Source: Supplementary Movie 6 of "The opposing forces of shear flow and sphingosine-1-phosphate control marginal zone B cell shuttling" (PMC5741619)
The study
The authors put purified mouse splenic marginal zone B cells in flow chambers coated with integrin ligands, film them under shear flow, and test how the lipid sphingosine-1-phosphate (S1P), its receptor S1PR3 and the cytoskeletal regulator Arhgef6 (αPIX) affect their movement.

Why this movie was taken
It is one of eight, covering wild-type, Arhgef6-/-, S1pr3-/- and double-knockout cells, each without and with S1P. This one shows Arhgef6-/- cells with S1P. Conditions for the matching figure are ICAM-1 coating (2.5 µg/ml), flow of 3 dyn/cm² and 200 nM S1P; they are not restated for the movie. Single panel, transmitted-light wide-field imaging, 10x objective, no fluorescent marker. Cells are small round bodies; coloured dots and lines are overlaid on tracked cells and their paths, the colours probably only telling cells apart. The assays ran about 30 min; frame interval and scale are not given. Flow direction is not marked in the frames; the paper's track plots put upstream at the top, but whether the movie has the same orientation is unsure.

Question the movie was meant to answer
How do Arhgef6-/- marginal zone B cells move under shear flow when S1P is present, in direction, speed and path shape?

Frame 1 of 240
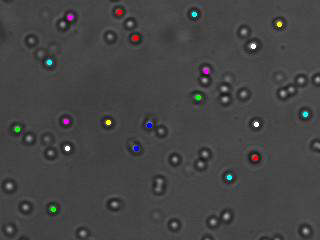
Marginal zone B cells sit at the edge of the spleen's white pulp, where blood pushes on them, so they must grip their surroundings and still be able to move. On ICAM-1, the likely coating here, the integrin LFA-1 provides the grip and actin remodelling drives crawling. In other studies, lymphocytes crawling on ICAM-1 through LFA-1 often move against the flow, so drag can act as a directional cue as well as a load. S1P, abundant in blood, signals to these cells through receptors including S1PR3. Arhgef6 (αPIX) activates the small GTPases Rac1 and Cdc42, which organise actin at the leading edge. The cells here lack Arhgef6 and receive S1P, so the movie tests whether they can still hold on, steer and travel under shear.

At the start, the cells lie scattered as compact, round bodies, mostly single, with several touching pairs and small groups. None shows an obvious spread front or tail, though 10x imaging could miss thin protrusions. A few fainter cells are probably above the focal plane and may be only loosely attached. The marked cells have no visible paths yet, so this frame sets their starting positions but cannot show whether they are firmly adherent, crawling or drifting.

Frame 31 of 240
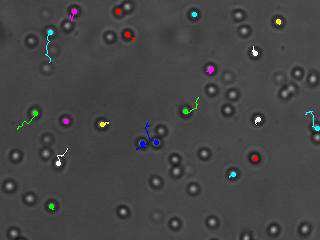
The cells are holding on and crawling, but without a shared direction. All the marked cells remain attached. The most mobile takes a kinked path two to three cell diameters long, while neighbours travel roughly the opposite way or sideways. About a third of the marked cells move a cell diameter or more; several barely leave their starting points. Slow, bent paths in differing directions argue against passive drift, since detached cells should be swept rapidly along the flow. LFA-1 grip and actin-driven movement therefore probably persist without Arhgef6, perhaps because other exchange factors activate Rac1 and Cdc42. Movement is also uneven: one cell lingers, then makes a quick run that brings it beside another marked cell, suggesting intermittent protrusion or release of adhesions. A touching unmarked pair also separates.

Most fainter cells stay put, so my earlier suggestion that they were loosely attached now looks unlikely. Whether S1P or the missing Arhgef6 causes the scattered headings cannot be judged without the comparison movies.

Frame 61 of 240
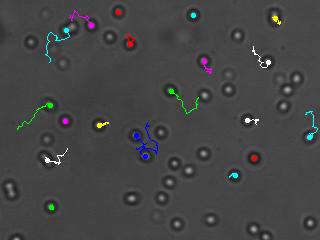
The marked cells stay gripped while repeatedly choosing new headings, so the fronts that pull them seem to last for a run and then be replaced. One turns sharply into a V-shaped path; another hooks sideways, and one of the close pair passes beneath its neighbour. These turns share no common direction and give no sign yet of steering with or against the flow. The longest paths now reach about four cell diameters. Some cells that had barely moved begin crawling, while about a third stay almost in place, perhaps from strong adhesion or weak polarity. One unmarked cell crawls to a tracked cell and touches it.

Grip is less secure among unmarked cells: three vanish from one frame to the next, at right of centre, at the left, and beside the right-hand cluster, as expected if adhesion fails and flow removes them. For one frame after the last loss, a faint body shows almost two diameters straight below the vacated spot. It is probably that cell in transit, so flow may run from top to bottom.

Losing Arhgef6 might destabilise Rac1/Cdc42-driven fronts and cause the turning, but S1P signalling or normal wandering could do the same.

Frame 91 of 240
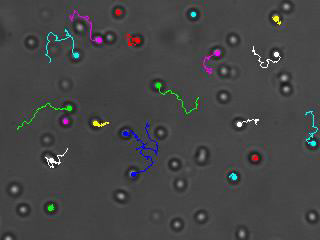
The cells keep alternating between pausing and running, which suggests that each front lasts for a run, collapses and reforms elsewhere. One upper-left cell dawdles, then runs almost straight for over a cell diameter; its neighbour runs first, then turns and slows beside an unmarked cell. The previously close tracked pair now diverges, showing that nearby cells under the same flow still choose different headings.

A crawling cell passes close by a stationary one without stopping, so the surface there supports movement. The five or six marked cells that stay put are therefore probably limited by their own polarity or adhesion release. Contacts remain brief: an unmarked doublet rotates and splits, while other cells come together.

The tracked cells all hold on, but two unmarked cells disappear between one frame and the next, one beside the right-hand cluster and one from the lower central group, probably by detaching, so grip is not equally secure. No shared upstream or downstream heading has emerged.

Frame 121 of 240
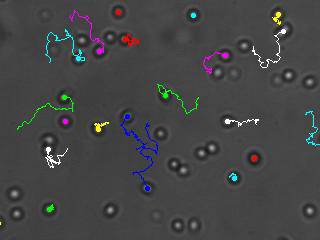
The cells are now doubling back, so their polarity axis seems able to reorganise completely while LFA-1 grip holds. The left runner stops beside a stationary cell, swings round and heads back almost opposite to its earlier course, while the central runner hooks and returns alongside its own path. The former close pair moves still further apart. With no common direction after the turns, drag still does not appear to set the headings, and repeated reversal costs the cells net distance.

Holding on is less secure than the tracks suggest: one unmarked centre-right cell vanishes early and another at upper left late, both abruptly, as expected if adhesion fails and flow carries them off. If cells were chosen for tracking because they stayed, the marked ones would under-represent such losses. The right-edge cell instead crawls out of view.

Contacts remain temporary, with the central unmarked doublet rotating and parting while two neighbours join. About six marked cells still barely move.

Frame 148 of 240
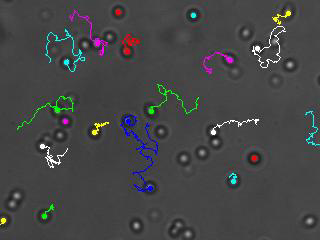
The cells keep their grip but now spend much of their crawling on loops and returns, as if new fronts keep forming to the side or behind. The upper-right runner circles back almost to its starting place, the left runner crosses its own path and stalls, and one central cell turns full circle within about a cell diameter. The lower central cell goes out about one diameter and returns. By contrast, the middle-right cell largely keeps its heading, so sustained polarity is possible without Arhgef6. A long-confined cell at upper left also finally sets off.

One cell of the central unmarked doublet lets go late. In the next frame a cell lies about two diameters straight below, and one frame later it is another diameter down, caught against the bottom pair. This is very probably one cell detaching, being carried by flow and being recaptured, because no other cell is lost and the displacement far exceeds any crawling step. It indicates that flow runs top to bottom, matching the paper's plots; crawling cells still share neither an upstream nor a downstream heading.

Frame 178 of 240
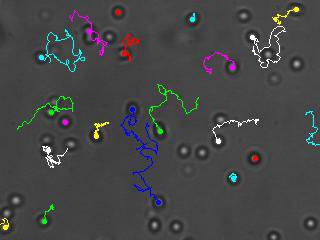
The cells still polarise in separate directions, and some that had been circling now commit to a run. The upper-left circuiting cell crosses its starting place and carries on past it, while the cell that had been looping within about one diameter finally breaks out toward the top. Its former partner crawls the opposite way, so if flow does run top to bottom, one is heading upstream and the other downstream under the same drag. A nearby cell goes out and back, and several others hardly move, so switching between confinement and runs probably reflects each cell's own front stability.

Grip again looks uneven. One of the bottom trio vanishes early, which would fit a weakly held recaptured cell lost again, although its identity is uncertain.

The middle-right cell appears to turn sharply while changing places with an unmarked neighbour. The tracker may have swapped them, so that turn is weak evidence of lost polarity.

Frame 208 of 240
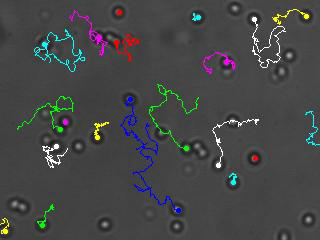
The cells still polarise independently, and opposite headings now run at the same time under the same flow. The upper-right runner crawls more than a diameter toward the top while the middle-right cell goes nearly two toward the bottom. If flow runs top to bottom, one climbs against the drag and the other goes with it, so their own fronts probably set direction. Persistence remains fragile: the upper-left circuiting cell soon loops and returns to its old circuit. Several near-stationary cells still hardly move.

Crawling also brings cells together. The central runner, which had crawled onto an unmarked cell that has stayed in place since the start, now moves off it and reaches two unmarked cells that have just closed up. It probably slid over or around the stationary cell, though the tracker could have passed its mark to that cell while they overlapped. At upper left, two tracked cells meet an unmarked one between them. Chance encounters could explain these meetings without attraction.

One of the bottom pair disappears from one frame to the next, probably by detaching.

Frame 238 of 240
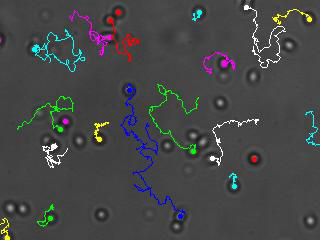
The cells end the movie as they began: attached, motile and without a common heading, so adhesion and crawling continue without Arhgef6 while coordinated direction is not evident. The long-confined cell at upper left leaves its meeting group and runs well over a diameter toward the top, reaching a stationary cell. The upper-right runner climbs on and meets an unmarked cell near the top edge; the two swing round each other and one crawls out over the edge, although which keeps the tracking mark is uncertain. The upper central cell climbs about a diameter and then turns back. The middle-right cell halts its run toward the bottom and swings round, and the central runner stalls beside the two cells it reached. Such changes fit short-lived fronts, with contact perhaps adding some pauses.

An unmarked cell below the upper-right runner crawls about two diameters sideways. A faint body it had passed over, in place since the start, vanishes in one frame, probably by detaching, so staying still does not prove a strong grip.

If flow runs top to bottom, neither drag nor S1P imposes a shared heading here. Attributing this to loss of Arhgef6 requires the wild-type and no-S1P movies.

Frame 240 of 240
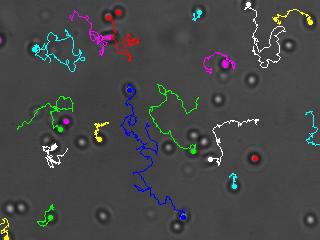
The cells change little in this last short interval: all visible cells keep their grip, and the moving ones continue as slow crawlers in different directions. The middle-right cell, having swung round, moves steadily toward the central group, so its new front is now pulling it sideways. An unmarked cell above it creeps toward the top, while the lower central cell and an unmarked cell left of centre shift sideways the other way. These steps are only a fraction of a cell diameter, but they are steady, as expected of actin-driven crawling rather than detachment or drift.

The upper-left cell is still edging past its stationary neighbour, so contact has not halted it. That weakens the idea that contact causes pauses.

By the end, these Arhgef6-deficient cells remain adherent and motile but show no shared heading; whether S1P changes this needs the matching no-S1P movie.

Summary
Marginal zone B cells must hold on against blood flow and still crawl; in other work they migrate upstream, which in the spleen would carry them toward the follicle (PMC10651737). On ICAM-1, the likely coating, LFA-1 probably supplies grip and actin-driven fronts supply movement. Cells lacking Arhgef6 still do both with S1P present. They begin as scattered round bodies (frame 1). By frame 61 several have crawled up to about four diameters along bent paths in differing directions. By frame 148 looping and doubling back are common, as if fronts last for one run and then reform elsewhere. By frames 208–240 the largest net displacement is roughly seven diameters toward the bottom, while other cells climb and five marked cells have stayed within about a diameter throughout.

Secure adhesion holds mainly for tracked cells: of 20 marked at the start, 19 remain and one crawls out of view. Unmarked cells fall from about 40 in frame 1 to about 30 in frame 61 and fewer than 20 in frame 240. About ten vanish abruptly inside the field; others crawl out. Times in minutes are unavailable because the frame interval is not given.

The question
Direction: the cells show no net movement against the flow. Of those displaced vertically by more than a diameter, three end nearer the top and six nearer the bottom (one of these left view at the right edge), and the mean vertical displacement cannot be told from zero. Flow very probably runs top to bottom: one detached cell is carried straight down and recaptured (frames 144–146), another appears briefly below its former place (frame 49), and in the companion movies described as migrating up the flow the cells drift toward the top. In the no-S1P Arhgef6-/- movie 16 marked cells end higher and 2 lower; in the Arhgef6-/- S1pr3-/- movie with S1P, 11 and 2. So S1P probably removes the upstream bias of Arhgef6-/- cells, and does so through S1PR3. This fits the paper's description that these cells migrate less effectively up the flow, but one movie per condition with few cells is limited evidence. The wild-type movie with S1P keeps a weak bias (13 and 6), so what Arhgef6 itself adds is unclear.

Path shape: tortuous, with hooks, loops and reversals, clearest in frames 148 and 208, plus a few straighter runs. Speed: intermittent and very variable. Paths are not shorter than in the companion movies, so direction rather than motility appears to be lost; absolute speed needs scale and interval.

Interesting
First, attached cells decline while nearly all tracked cells remain. Tracking may select strong adherers and hide weak grip. Unmarked cells also become fewer in the companion movies, with and without S1P, so the loss is not special to this condition. I am confident of the decline, less so of detachment as its main cause. Counting every cell's fate, with stepwise shear increases and LFA-1 blockade, would test this.

Second, the same few cells stay almost still while neighbours crawl under the same flow. They may differ lastingly in LFA-1 activity, polarity or viability. Strong grip alone may not explain it, since an unmarked cell at upper left that had hardly moved vanished abruptly near frame 117. A viability dye, an antibody reporting active LFA-1 and a live actin reporter could separate these possibilities.

Third, several faint bodies keep nearly fixed positions from frame 1 to frame 240, but one crawls several diameters (frames 1–109) and another, fixed since the start, vanishes at frame 227. They may be a mixture of flattened, strongly spread cells and dying cells with reduced contrast, though focus could contribute. Interference reflection imaging of surface contact, plus a viability dye, would tell.

